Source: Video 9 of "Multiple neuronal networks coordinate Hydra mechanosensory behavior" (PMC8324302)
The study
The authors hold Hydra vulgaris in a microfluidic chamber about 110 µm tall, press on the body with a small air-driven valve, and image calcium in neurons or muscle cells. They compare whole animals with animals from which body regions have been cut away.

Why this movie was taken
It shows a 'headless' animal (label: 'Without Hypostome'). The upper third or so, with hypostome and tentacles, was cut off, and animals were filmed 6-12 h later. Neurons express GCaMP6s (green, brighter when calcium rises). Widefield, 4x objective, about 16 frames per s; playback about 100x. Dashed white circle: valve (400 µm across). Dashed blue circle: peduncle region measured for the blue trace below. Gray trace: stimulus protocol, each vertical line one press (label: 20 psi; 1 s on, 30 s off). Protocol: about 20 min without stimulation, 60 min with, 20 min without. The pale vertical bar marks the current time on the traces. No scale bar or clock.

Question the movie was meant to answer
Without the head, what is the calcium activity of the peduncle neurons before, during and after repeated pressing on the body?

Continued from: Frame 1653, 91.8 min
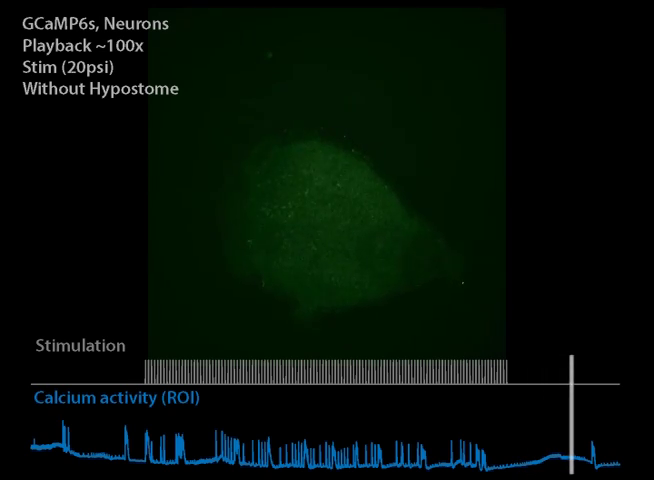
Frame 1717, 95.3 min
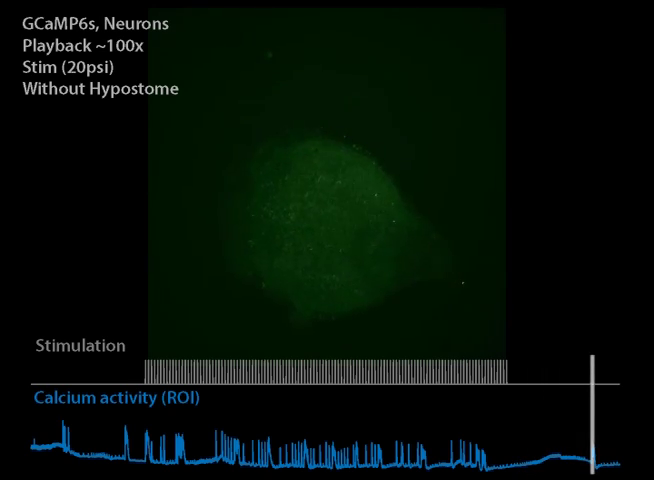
The headless animal stays quiet for about three more minutes, then begins to contract with no press delivered. Until 94.7 minutes the cone barely changes and the stalk is dark. By 95.3 the body has just begun to round up and the stalk to blunt, and the time bar reaches a new cluster of spikes, the first in about 18 minutes. The remaining net is probably about to start, or has just started, another spontaneous contraction burst, so it kept this ability through an hour of pressing, though after a longer gap than the ten minutes before stimulation.

The peduncle neurons are not visibly lit in this frame although the body has started to shorten. The bar still leads the plotted trace by several seconds, so the volley may not have begun; the slight rounding could then be early muscle tone, or a weak opening pulse too brief to be caught.

Small bright cells reappear at the body's shoulder near the stalk and along its margin. Some body neurons may be joining, but contraction also crowds cells together.

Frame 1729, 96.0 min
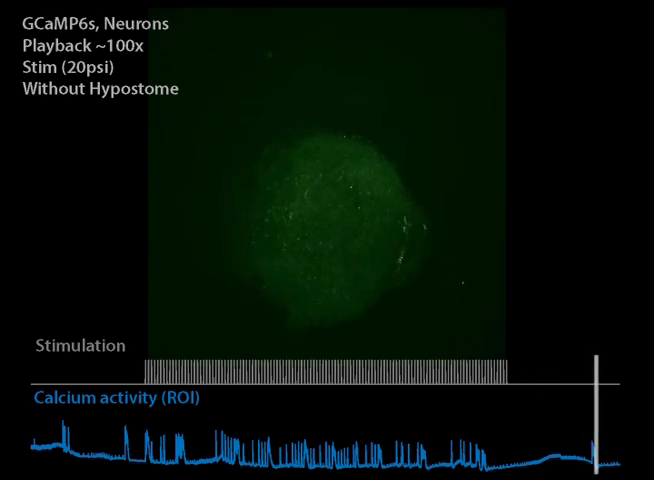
The headless animal fires a full spontaneous contraction burst, about 15 minutes after the last press. Within roughly ten seconds the dark peduncle neurons light up together in a dense band across the stalk, and the remaining cone is pulled in to a short cap on a balled body. The dark stalk in the last frame was therefore the very start of the burst or a gap between pulses, with ectodermal muscle already shortening.

The band is as bright or brighter some 25 seconds later, then fades to a few cells within about ten seconds. Earlier isolated volleys cleared that quickly, so repeated pulses probably sustained this one. The pattern, including a cell or two at the stalk base, resembles that seen during pressing, which suggests that spontaneous and press-associated volleys share a circuit.

The trace baseline sits lower after the burst, again fitting body tissue leaving the measured region. Few other body neurons visibly join.

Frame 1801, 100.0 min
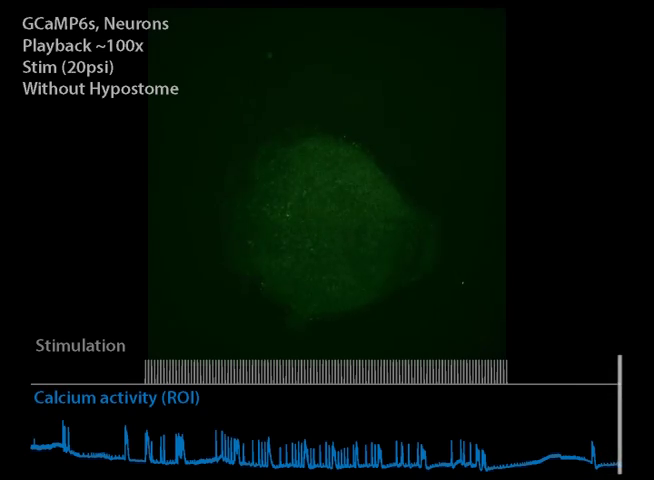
The headless animal's peduncle neurons return to quiet after the burst, and the ectodermal muscle begins to relax. The stalk band is dark by 96.7 minutes and the trace shows no further large spikes. Over the next three minutes the short cap eases outward and the body's shoulder straightens toward the foot, the first stage of the slow cone formation seen after earlier bursts.

A small cluster at the stalk's edge glows at 99.3 minutes without the rest of the band and is dark at 100.0. No contraction follows, so a few cells probably fired outside the contraction-burst network. Such local activity might contribute to the tiny ripples on the quiet baseline, though tissue motion could too.

Across the movie, the trace shows two spontaneous bursts before pressing, dozens of volleys during it and one burst afterward. The headless net thus starts bursts unaided, and pressing probably raises its firing, but unreliably. A single animal cannot show how much the head normally contributes.

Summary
In this headless Hydra, peduncle neurons fire together as part of the contraction-burst network, and ectodermal muscle probably turns those volleys into shortening. Before pressing, the net fired two spontaneous bursts (5.5-6.8 and 16 min). Each pulled the body into a ball, and after the first it drew out into a cone over minutes. The first press, at 19.5 min, was followed within seconds by another burst.

Firing then stayed sparse until about 31 min apart from a burst at 24.7-26.0 min that began without an immediately preceding press. From 31 to 59 min brief volleys recurred, mixed with longer bursts, and the body mostly stayed balled, probably because each volley renewed muscle tension before it decayed. From 60 to 77 min volleys alternated with silences of two to four minutes, and the stub lengthened when they were rare.

The neurons fell silent from about 77 min, before pressing ended near 81 min. One spontaneous burst followed (95.5-96 min), then quiet and renewed relaxation to 100 min.

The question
Without the head, peduncle neurons fire rare spontaneous bursts before (6.0, 16.2 min) and after (95.8 min) pressing, and dozens of volleys during it. Neither activity requires the head. Other work places a gap-junction-coupled pacemaker group in the peduncle itself [PMC3882753], which fits.

The presses do trigger volleys. Isolated flashes during pressing fall within about six seconds after a press, and at 44.4 and 73.6 min the stalk is alight while the valve is visibly down. Overall the stalk is lit in about 43% of frames in the first 8.5 s after a press, against 11% otherwise. Many presses still fail (26-31, 67-71, 77-81 min), some with the valve seen down and the stalk dark (41.3, 42.9, 72.0 min). In the same study's unpressed headless animal, bursts came only every 5-13 min, about 13 in 100 min, with no runs of brief volleys at half-minute spacing. These are single animals, so how much the head normally adds cannot be measured here.

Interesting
Two kinds of firing seem to overlap: brief volleys locked to presses, and longer bursts every few minutes (24.7, 34.7, 40.4, 46.7, 51.3, 55.3, 59.1, 66.4, 75.8 min), two of which began off the press beat. Silences often follow the longer bursts. An internal burst rhythm with a refractory period may therefore gate touch. I am fairly sure of the pattern, but not its cause. Varying the press interval, or pressing at set times after a spontaneous burst, would test it.

Volley spacing may set body length: closely spaced volleys accompany a ball, while gaps of several minutes allow a cone. Muscle may hold tension well beyond each volley. I am moderately sure, since chamber flattening and passive recoil also shape the body. Imaging muscle calcium and length alongside neurons would test it.

Body-column cells flare late in some long bursts (6.7, 35.3, 40.7 min) but not in isolated volleys, whereas an edge cluster glowed alone near 99 min without contraction. Body cells may need sustained drive, and a separate local group may exist beside the burst circuit. I am unsure, because bleaching, focus and crowding reduce the contrast. Cell tracking at higher magnification, with subtype-specific reporters, would help.

